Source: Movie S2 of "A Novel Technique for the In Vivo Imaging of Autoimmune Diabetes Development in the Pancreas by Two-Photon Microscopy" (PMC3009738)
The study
The authors develop a surgical and two-photon method to film immune cells, beta cells and vessels in the pancreas of living, anaesthetised mice. The spleen is removed, the splenic vessels are cauterised, and the pancreatic tail is glued by its edges to a pedestal in warm buffer.

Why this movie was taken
It is a check on the condition of the exposed tissue, in a single normal animal without diabetes induction. Green is GFP in beta cells (MIP-GFP mice), marking islets; red is 70 kDa Texas-Red dextran injected intravenously, marking vessels. GFP signal can overlap into the red channel, so islets may look yellowish. Left column, Region 1; right column, Region 2. Top: overviews, projections of 43 and 35 planes 3 µm apart (1.5 µm pixels), apparently still. The boxed areas are enlarged below and, for Region 2, also at top right: single planes at 9 frames per second (1 µm pixels), clock 0 to 6 sec. Scale bars 100 µm.

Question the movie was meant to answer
What is the state of blood flow and of the vessels in and around islets in the exposed pancreas?

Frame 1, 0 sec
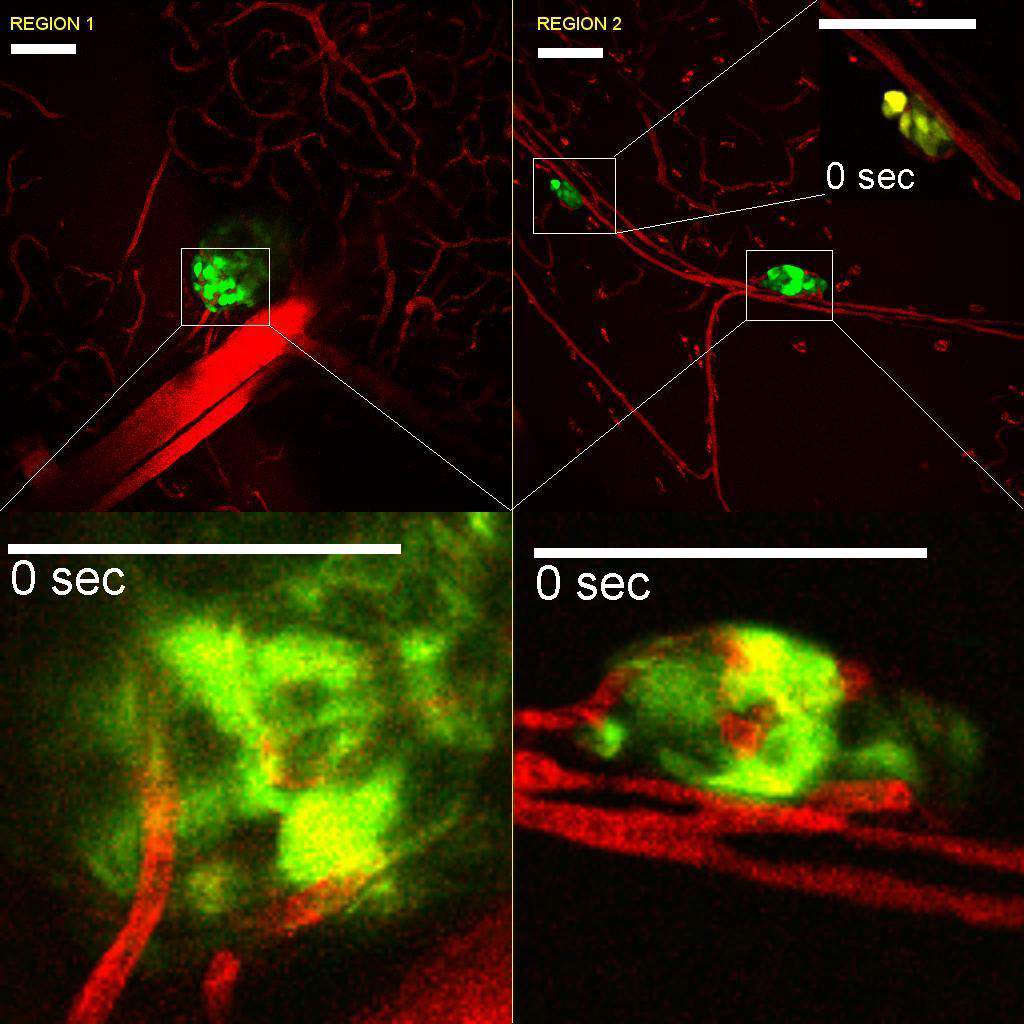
The pancreatic islet is a cluster of endocrine cells threaded with blood vessels. Its beta cells sense glucose in the plasma and release insulin back into it, so they depend on steady perfusion. In other work, arterioles feed the pancreas regionally, most islets touch no arteriole, and islet capillaries are continuous with those of the exocrine tissue (PMC10378168, PMC8142941). Here MIP-GFP marks the beta cells and the 70 kDa dextran fills the plasma. Red cells exclude dextran, so their passage should appear as moving dark gaps. The fast recordings will test whether blood still moves and stays inside its vessels after splenectomy, cautery and gluing, which could cut inflow or injure endothelium.

At this moment the vessels are filled and their walls appear to hold: dextran outlines sharp lumens, with little in the surrounding tissue. In Region 1, a larger islet sits beside a wide vessel, amid winding capillaries of what is probably exocrine tissue. In Region 2, two small islets, about 50 and 100 µm long, lie against long, parallel vessels. Dextran-filled profiles touch the larger one's edge and occupy a gap between its beta cells, probably an islet capillary, although GFP overlap makes faint signal there uncertain. The scattered bright spots could be capillary segments or cells that took up dextran. Filling shows that dextran arrived, but not that blood is flowing now.

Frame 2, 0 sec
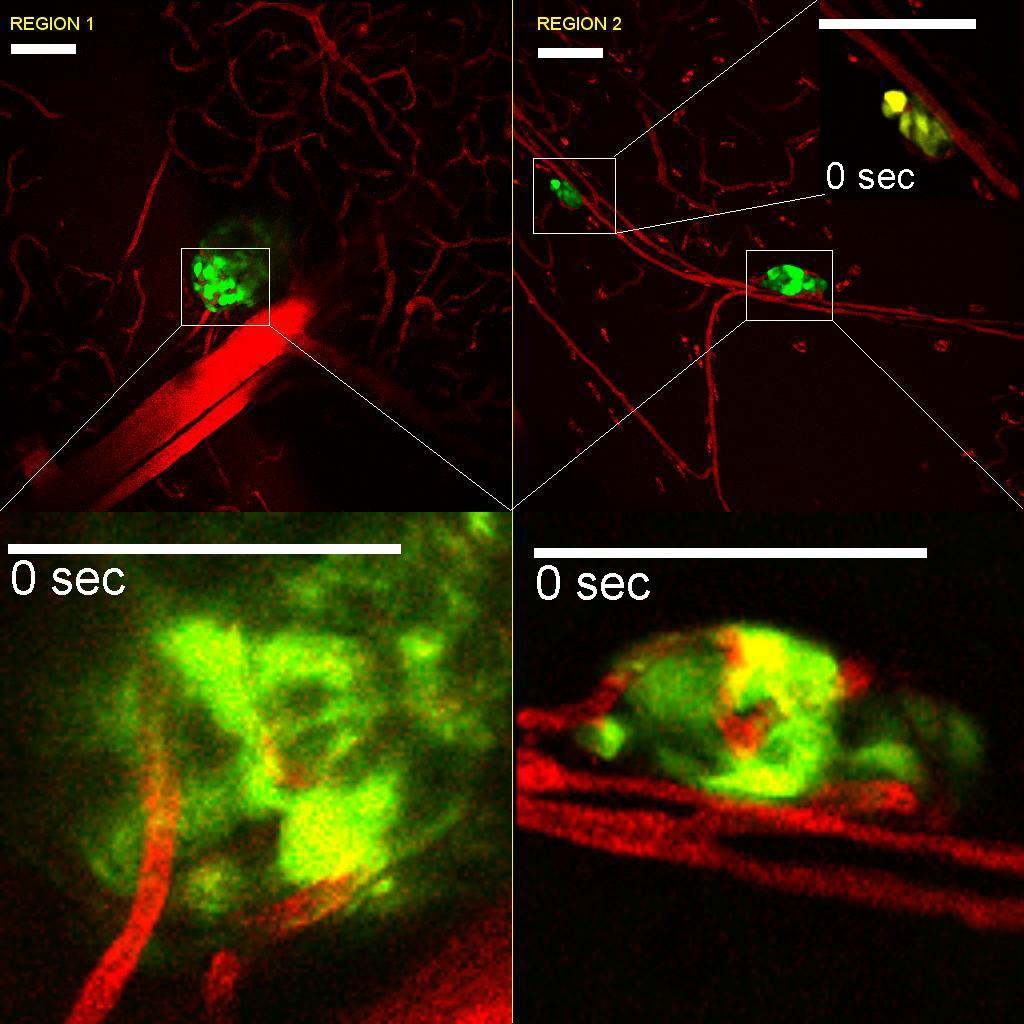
Blood is probably moving through the vessels at the larger Region 2 islet, because the plasma pattern inside them changes within about a tenth of a second while the vessels and beta cells stay almost in place. The short vessel segment against the islet's lower edge was fairly evenly filled with dextran; now its middle is about a third dimmer, while its far end holds its signal. Dextran on the path between beta cells brightens by about a quarter, and the mottling in the parallel vessels has rearranged. Red cells displacing plasma would do this. In mouse brain capillaries they travel about 0.4–1.4 mm per second (PMC7758475), far enough at 9 frames per second to cross much of this islet between images, so individual cells and flow direction cannot be followed here.

The Region 2 beta-cell GFP also changes slightly, so a small focal shift, perhaps from breathing, could contribute. Region 1 gives a first, weak hint of flow: a small vessel profile beneath its islet loses about a quarter of the dextran signal at its centre, while the beta cells there barely change. No dextran spreads into the tissue, though this interval is too short to exclude slow leakage.

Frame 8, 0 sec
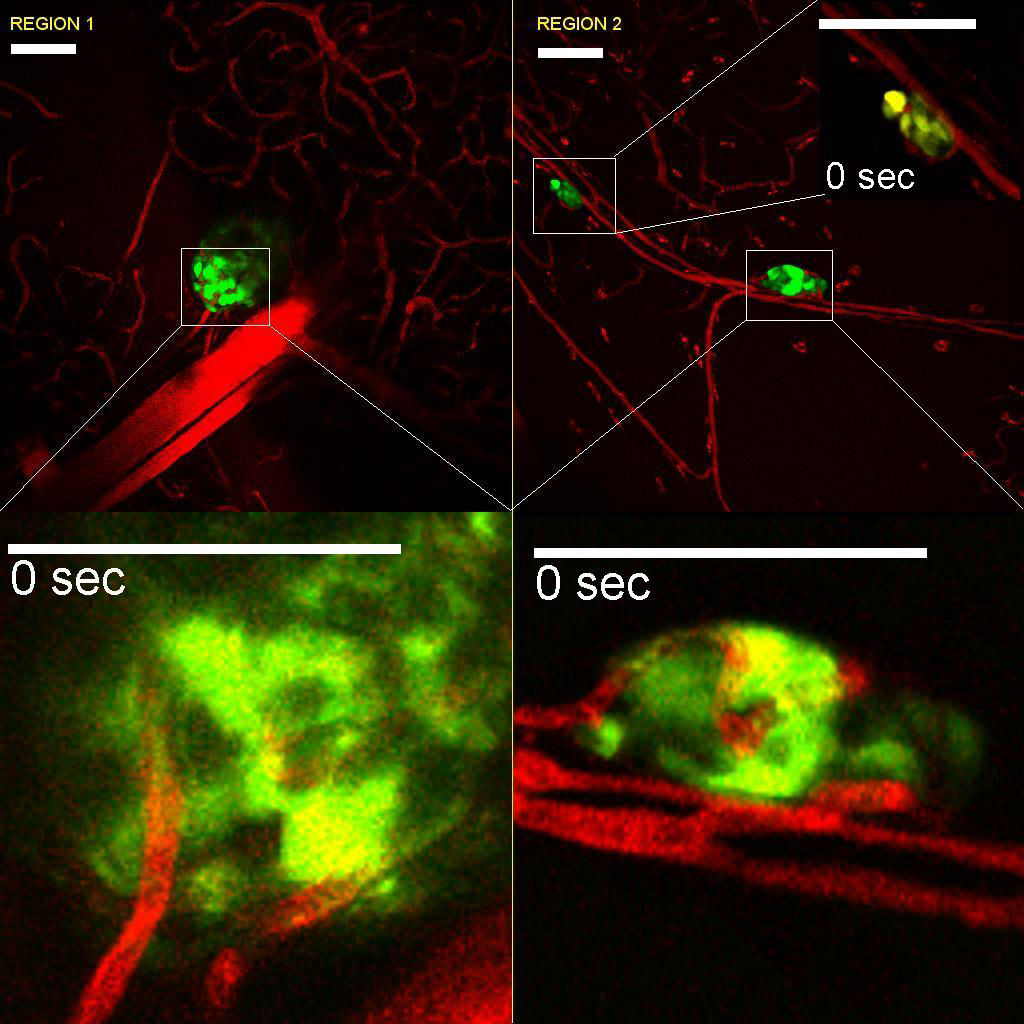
Blood probably keeps moving at the larger Region 2 islet. Over roughly two-thirds of a second, the plasma signal in the middle of the short segment at its lower edge falls and recovers several times and ends well filled. Dextran on the path between beta cells instead ends about a fifth dimmer than it began. Irregular exchange that differs between neighbouring lumens fits red cells and plasma alternating through open vessels. A stalled column of blood should hold one pattern, apart from noise and tissue motion. Direction and speed remain unresolved.

Tissue motion still contributes to the larger vessels, because the parallel vessels past the islet brighten and dim together with small changes in beta-cell GFP. At the smaller islet, the beta cells stay in place and the neighbouring vessel keeps its width of about 10 µm, so nothing there suggests constriction.

In Region 1, the small profile beneath the islet refills at its centre, dims and refills again, and fine dark specks in the capillary along the islet's flank rearrange between images. Both changes fit passing red cells, so flow is becoming likely there too. Dextran remains confined to lumens in both regions, so there is no gross endothelial leak over this short interval.

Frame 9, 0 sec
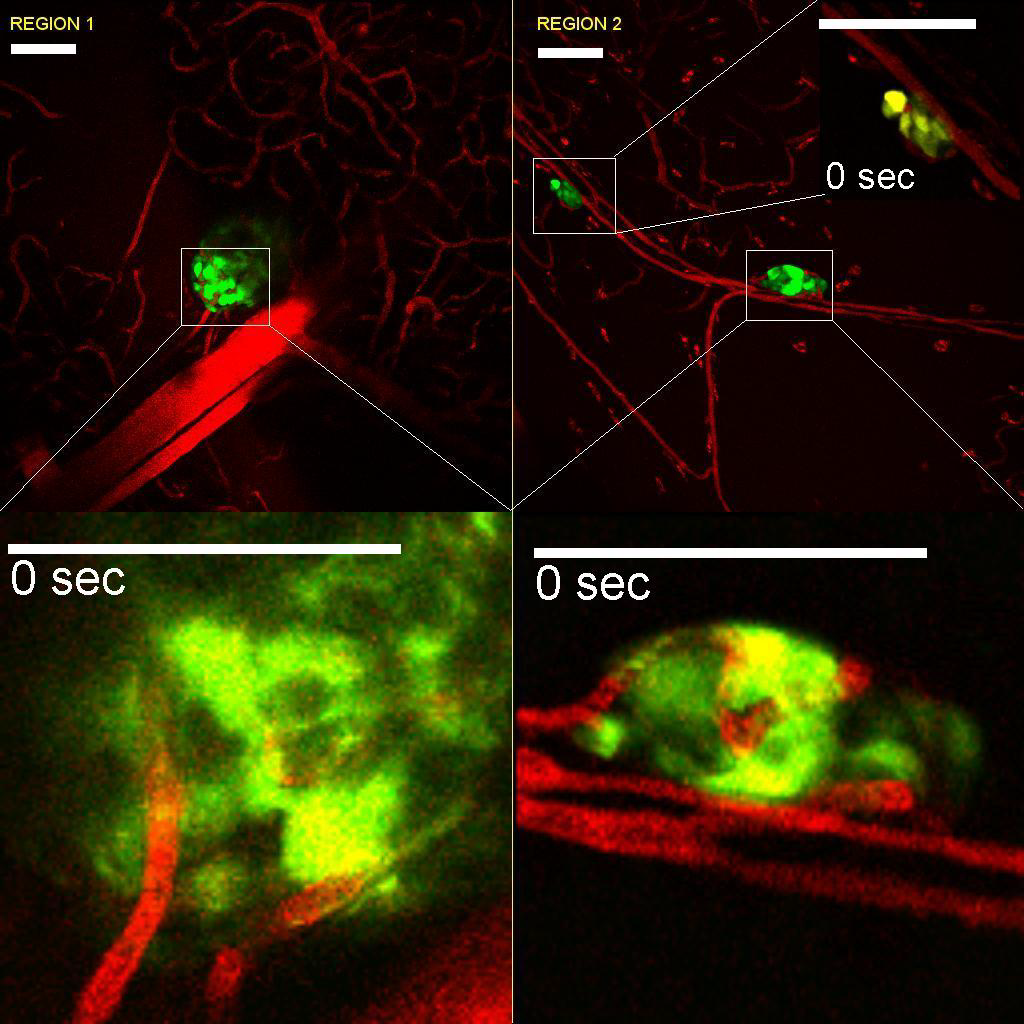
Blood probably continues to pass through the vessels at the larger Region 2 islet. In the short segment at its lower edge, the middle loses about a third of its dextran signal in a tenth of a second and the far end loses less. A plug stuck there would not empty, refill and empty again, so passing red cells fit better. At the same moment the vessel leading to the islet's upper margin brightens by about a fifth, so neighbouring lumens change in opposite directions. Between the beta cells dextran again changes outline, though GFP overlap still blurs its edges. Past the islet, one of the parallel vessels dims while its partner brightens, and beta-cell GFP changes too, so a slight tilt in depth probably explains that pair.

In Region 1, the capillary along the islet's flank keeps its full visible length, and the dark specks in its lumen give way to more even dextran. The neighbouring beta cells change no more than usual, so a change in red-cell content is a reasonable reading, although one interval proves little. Dextran still stays within the vessels.

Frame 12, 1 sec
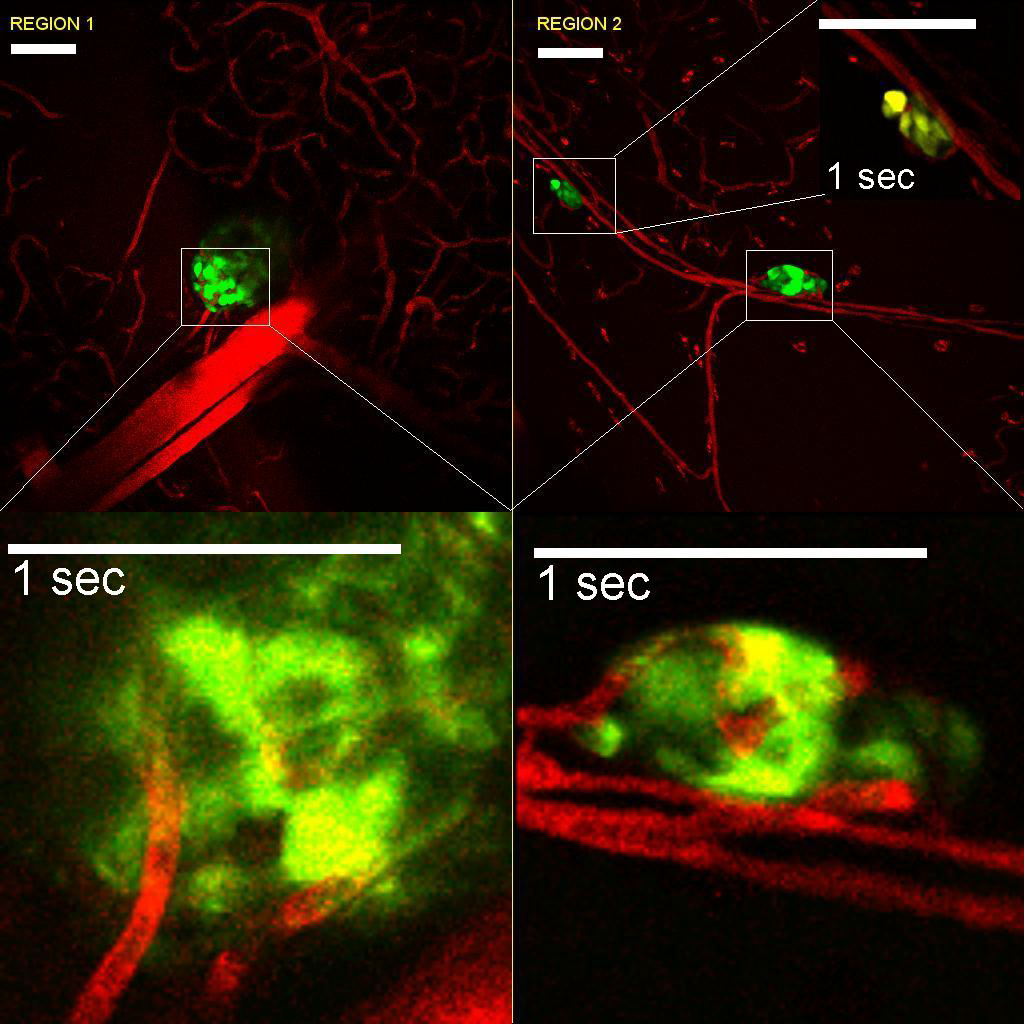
Blood probably keeps passing through the larger Region 2 islet, now about one second into the recording. Over the last third of a second, the far end of the short segment at its lower edge brightens by about a quarter and its middle recovers slightly. Meanwhile dextran on the path between beta cells falls by about a sixth, and the vessel leading to the upper margin, which had just brightened, dims by about a third before partly refilling. Lumens of one islet that change independently fit red cells and plasma alternating in open vessels better than one shared movement of the tissue. They still show neither direction nor speed.

At the smaller islet, the beta cells and the width of the adjacent vessel hold steady. In Region 1, the flank capillary's upper end briefly brightens and returns, and then nearly half of its visible length darkens in a mottled pattern. The surrounding beta cells do not change to match, so red cells entering that capillary are the likelier cause. Flow in Region 1 is therefore probable, though a slight shift through focus could add to these changes. Dextran remains inside the vessels, with no visible leak.

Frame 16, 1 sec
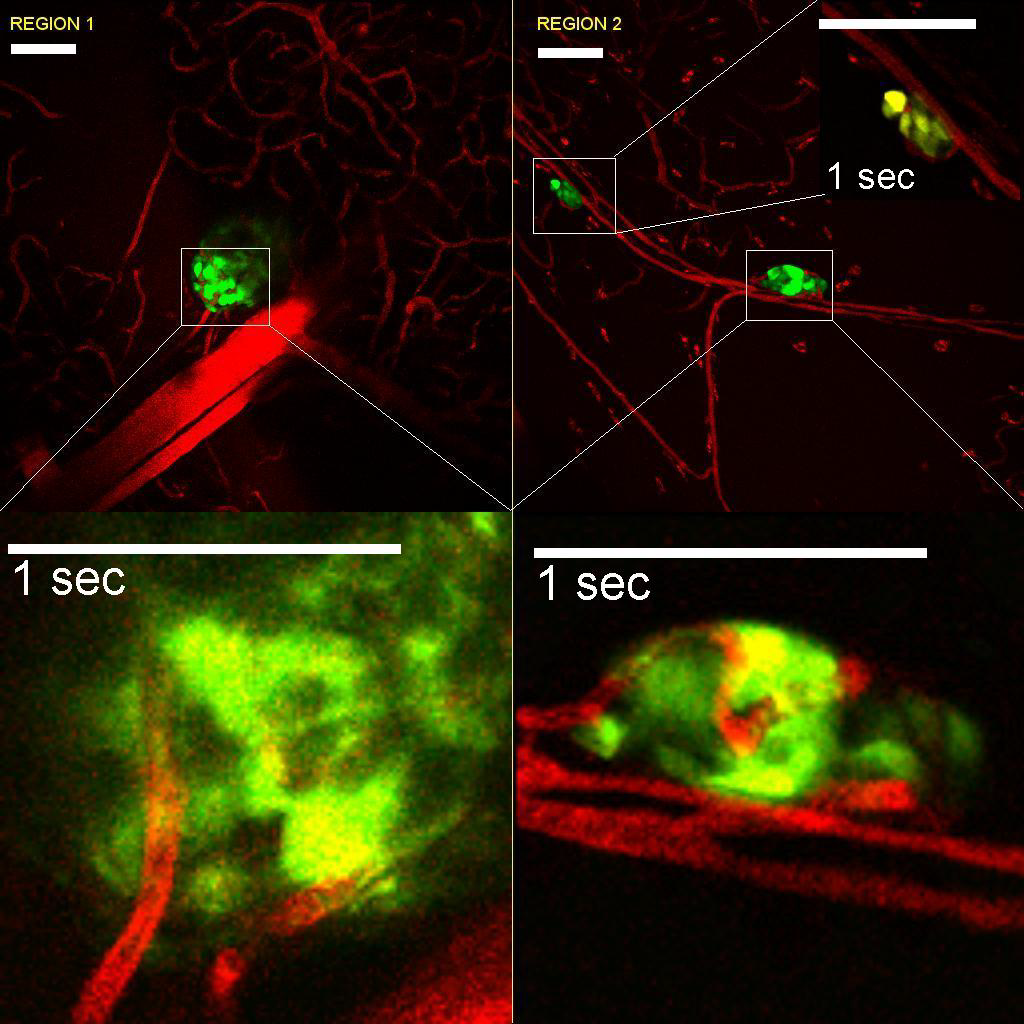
The larger Region 2 islet probably carries blood through a capillary that runs between its beta cells. Over a little under half a second, dextran along their border brightens, weakens and brightens again. It now forms a nearly continuous path from the islet's upper edge down to the central gap, so the separate patches are probably parts of one lumen seen in section. The dark notch inside the gap could be a blood cell, but an unlabelled islet cell would look similar.

The short segment at the lower edge becomes more even as its middle refills while the far end stays bright, as expected if plasma and red cells keep exchanging there. The beta cells around both lumens barely move, though slight focal shifts and GFP overlap still limit this reading.

Region 1's vessels now change clearly. The segment beneath the beta cells brightens for a single image and returns to its usual level. The small profile below it loses about a third of the signal at its centre and then nearly doubles within two-tenths of a second. The beta cells beside them do not follow, so plasma and red cells passing through probably explain both. No leak appears in either region.

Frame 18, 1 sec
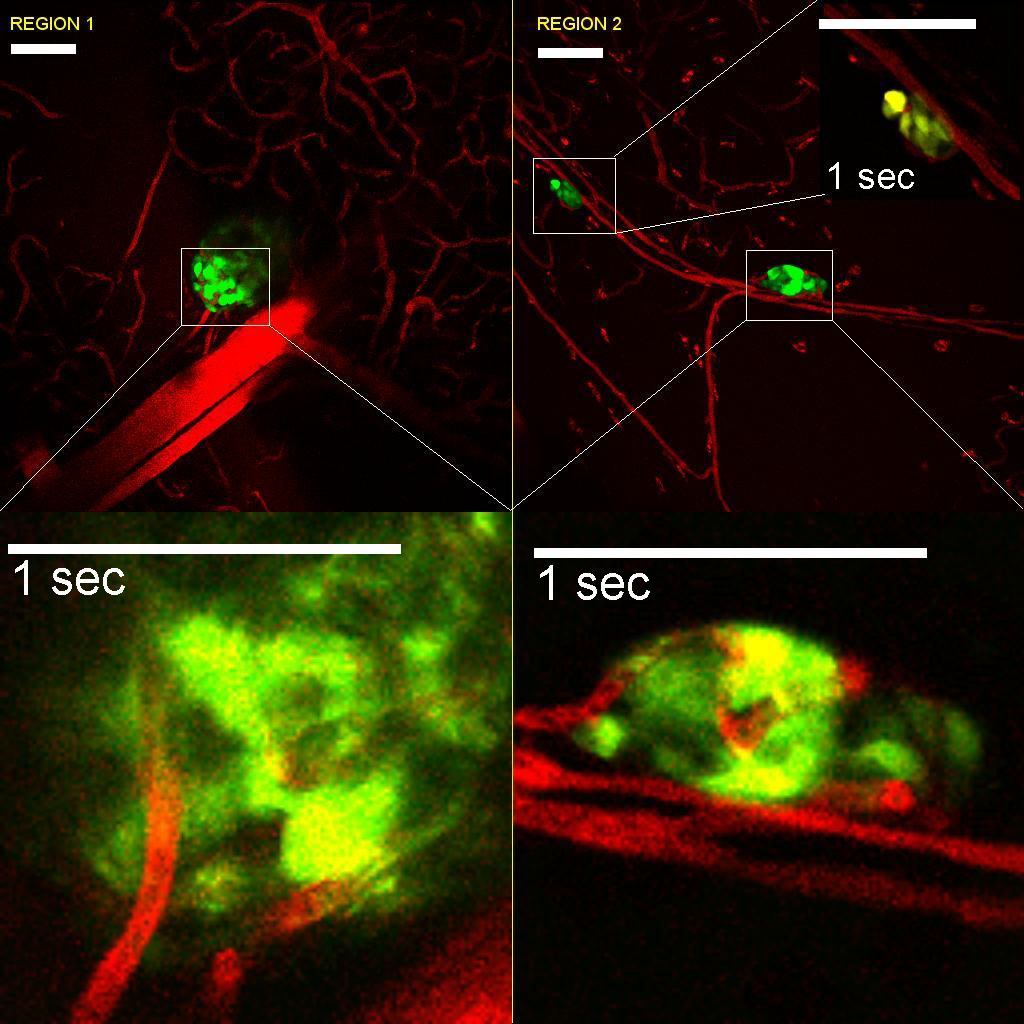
The tissue around the larger Region 2 islet probably moved slightly through the focal plane, which makes flow harder to judge. Within about a tenth of a second, the short segment at the islet's lower edge goes from evenly filled to dim, leaving a small, round bright profile at its far end. At the same time, two of the parallel vessels look about 1 µm thinner, the dark slit already present between them lengthens by several micrometres, and beta-cell GFP changes more than usual. Red cells could dim one lumen but would not move the gap between neighbouring vessels, so a breath or arterial pulse is the likelier cause. The round profile may be the segment turning out of plane. This weakens my earlier case for red cells there, since the same pattern could recur with each movement.

Between the beta cells, the dextran path thins and the gap keeps a rim around a darker centre. A blood cell could sit there, but motion and GFP overlap could also explain it. In Region 1, the small profile's centre, bright two-tenths of a second ago, loses over a quarter of its signal while the beta cells nearby hold still, so passing blood remains probable there. Dextran stays inside the vessels.

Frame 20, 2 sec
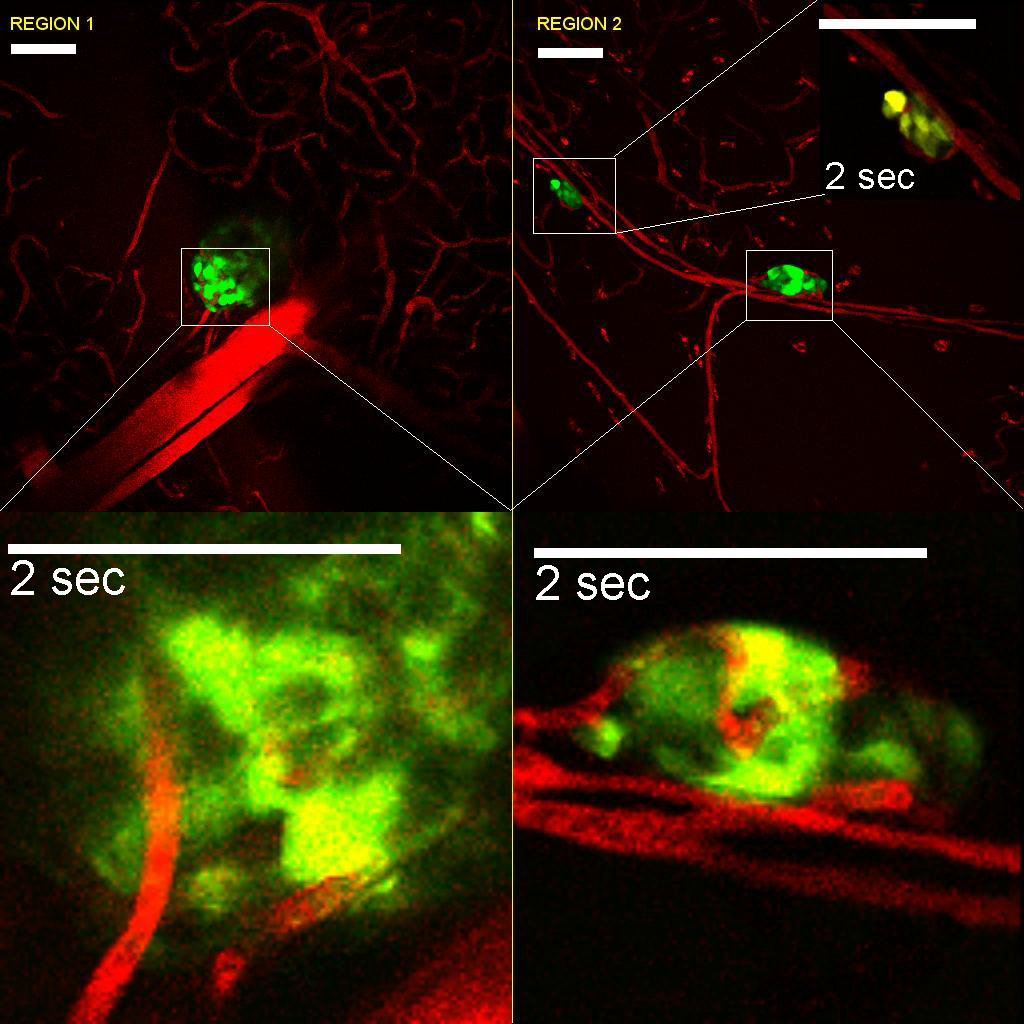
Region 1 now gives its clearest sign of moving blood. The capillary along the islet's flank, mottled with small dark specks a tenth of a second ago, turns smooth and brighter along all of its visible length, about 70 µm, with a mean rise of roughly 15%. The neighbouring beta cells neither sharpen nor brighten, and the capillary does not widen. A stretch of plasma almost free of red cells passing through would do this. To replace the red cells over that length between two images, blood would have to move at roughly half a millimetre per second or more, although line-by-line scanning makes this approximate. Direction stays unknown.

The short segment at the lower edge of the larger Region 2 islet probably fills with fresh plasma again. Over about two-tenths of a second it goes from a dim stretch with a bright round tip to an evenly bright tube, while the slit between the parallel vessels stays open. Movement alone should have shortened the slit as the segment recovered. Dextran between the beta cells also strengthens along its earlier route, which supports a single open capillary there. The dark notch beside it persists, so it is less likely to be a passing red cell. Neither region shows a leak.

